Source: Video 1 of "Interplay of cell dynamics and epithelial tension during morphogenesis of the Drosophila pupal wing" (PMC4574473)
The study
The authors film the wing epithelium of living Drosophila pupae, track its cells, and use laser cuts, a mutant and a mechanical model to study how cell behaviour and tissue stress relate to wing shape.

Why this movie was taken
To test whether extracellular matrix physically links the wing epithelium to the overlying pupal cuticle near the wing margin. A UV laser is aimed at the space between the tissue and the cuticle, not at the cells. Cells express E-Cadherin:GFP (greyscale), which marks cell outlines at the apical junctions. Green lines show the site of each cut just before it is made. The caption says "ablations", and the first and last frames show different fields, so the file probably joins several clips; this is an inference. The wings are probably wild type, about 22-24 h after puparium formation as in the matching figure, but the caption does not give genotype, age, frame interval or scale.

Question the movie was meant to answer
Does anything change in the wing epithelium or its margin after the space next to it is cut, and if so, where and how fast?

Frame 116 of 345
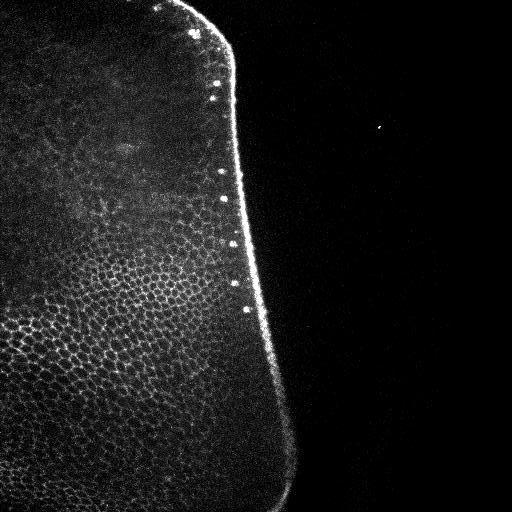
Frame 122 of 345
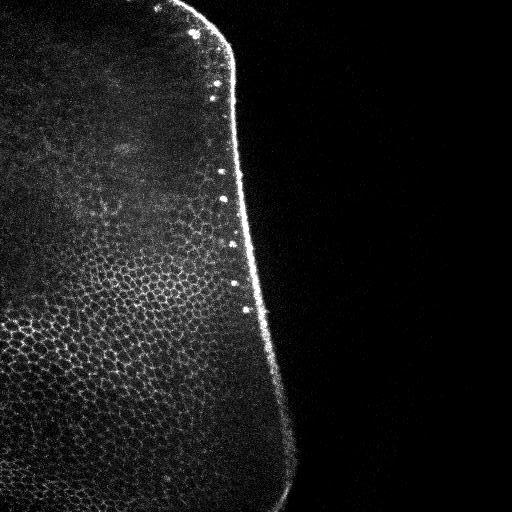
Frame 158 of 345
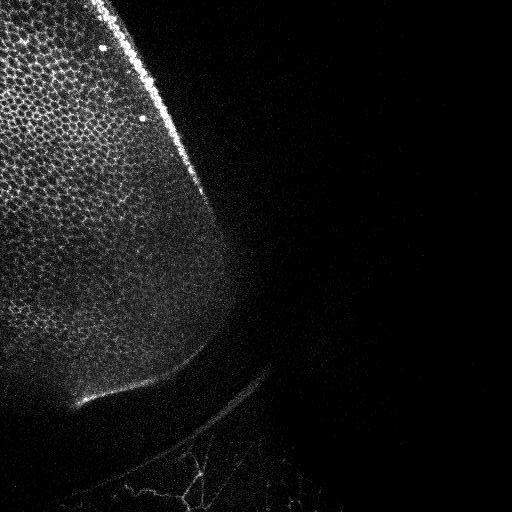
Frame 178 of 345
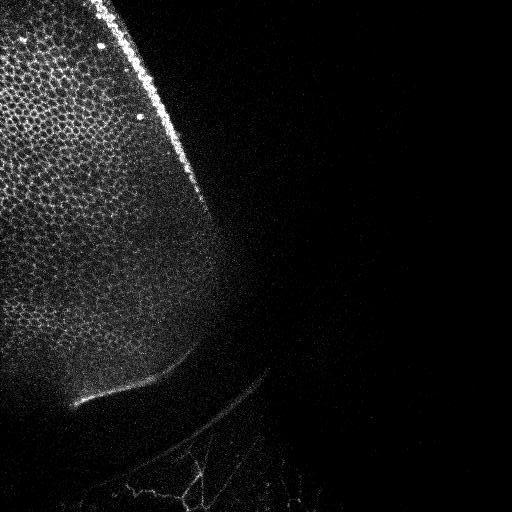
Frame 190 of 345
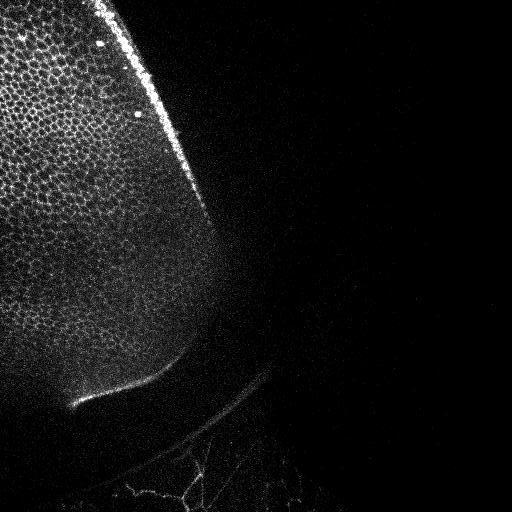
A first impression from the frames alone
Repeated cuts on one line do almost nothing, then the corner releases. Seen: three markers retrace one line (frames 128, 138 and 148 show it). The corner moves by at most a third of a cell after the first two passes, then pulls in by about two cells by frame 158. Inference: many links may share the load, with release only after enough are cut or the laser reaches the right depth. The near-null passes also act as an accidental control against contraction caused by laser light alone. Laser energy and depth are unknown, so a simple technical failure is possible.

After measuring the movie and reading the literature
Two laser passes barely move wing; third releases
In one fly pupal wing, two laser passes along a line in the gap beside one corner moved the tissue by only a fraction of a cell, and a third pass on the same line made it spring back by one to two cells; the cause was not tested, and incomplete cutting is more likely than a new property of the tissue.

The wing margin is tied to the pupal cuticle by apical matrix containing Dumpy, and cutting that matrix lets tissue retract. The first reader saw two passes on one line do little and a third release the corner. This is correct, for one event in one wing. What was not tested, and cannot be from this file, is why: laser energy, cut depth and surviving matrix are unknown.

Most of frames 123-158 are frozen marker images; the evidence is six live and three marker images. The lines coincide. Tissue inside the corner moved 2.2 px across pass 1, 0.8 px across pass 2 and 13.6 px across pass 3, while fixed landmarks moved 0.05 px or less. With cells 10-15 px apart, the whole interval through pass 2 is about a third to half a cell near the corner, and pass 3 one to two cells. Pass 1 has one frame before it, so part of its motion may be drift. Of eleven marked passes, eight moved the tissue clearly, two were near-null, and one, pass 4 on this line, is ambiguous: its 4.8 px is not clearly above ongoing creep.

I favour incomplete cutting, at about 60%. Cuts span over 10 um in depth, and the authors' Dumpy stack shows the link reaching the posterior-distal corner only in its deepest planes; placing our field there is inference. The one other exactly repeated line gave two large retractions, showing that one pass can leave load behind, though there the first pass already worked.

Several measurements go against this. Marker images show no refocus before pass 3, and the same line then worked, so a simple depth miss is not supported. Cooperative failure of shared links stays possible at about a fifth, but pass 2 added nothing measurable and only one live frame follows it. Changed laser settings are also possible. The cuticle brightened facing the line only after pass 3, but a similar rise follows one large release and not another, so it does not decide.

The 'accidental control' against light-induced contraction holds only if energies were equal, and does not exclude summed dose.

The source paper reports retraction but, in passages and figures opened, not ineffective passes. A recoil protocol already warns that weak settings fail to rupture. What is left as new is a single pass-by-pass record. Imaging labelled matrix between passes of known energy and depth would settle it.

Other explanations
1. Load sharing with threshold release of many links, about 20%. FOR: same line, no visible refocus, nonlinear steps (2.2, 0.8, 13.6 px), uncut flanks beside a short line. AGAINST: pass 2 added nothing measurable; no accelerating creep seen, though only one live frame follows pass 2. Untested: needs matrix imaging between passes.
2. Operator changed energy or aim before pass 3, about 12%. FOR: passes follow after three and then one live frame, like trial and adjustment; cuticle brightens only after pass 3. AGAINST: brightening also follows one large single-pass release, so it may be a consequence; no refocus seen. Energy untested.
3. Delayed viscoelastic response, about 3%. AGAINST: motion was slowing and jumped across pass 3; only one frame after pass 2.
4. Drift, focus or splice artefact, under 2%. AGAINST: fixed landmarks still to 0.05 px.
5. Light-induced contraction, under 5%. Near-null passes argue against it only at equal energy, and not against summed dose, so the 'accidental control' claim is weak.

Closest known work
PMC4574473 (opened; source): same wing and method; reports retraction. Its near-undetectable distal retraction is in dumpy-ov1. 
PMC10366990 (opened), nearest on the null passes: laser power and iterations must be calibrated, and too weak a laser bleaches without rupturing; embryo, cytoskeleton rather than matrix. 
PMC10843330 (opened): pupal-wing cell cuts and rheology; cites Dumpy margin links. 
PMC7617321 (opened): wing tethered by Dumpy; tissue cuts only. 
PMC10597583 (opened): elastic Dumpy matrix in trachea. 
Ray et al. 2015 (cited in PMC10843330): searched, not found, not read. 
Left as new: only a single pass-by-pass record of null, null, release at a wild-type-like wing corner (genotype not stated).

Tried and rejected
Edge tracing on the more distal rays was unstable once the margin blurred. Tissue correlation was unreliable across 1>13, 62>73 and 298>309 (scattered vectors), so margin positions were used there. No bleached stripe localised to the laser line, a weak test. Cuticle brightening as a depth gauge was dropped: it cannot separate aim from recoil and is absent at one large release. Videos 8 and 9 have no pre-cut frames. Micrometre conversion was dropped because the Figure 1B scale bar and plot do not agree well. My earlier statement that pass 4 clearly released more is withdrawn as ambiguous against drift.

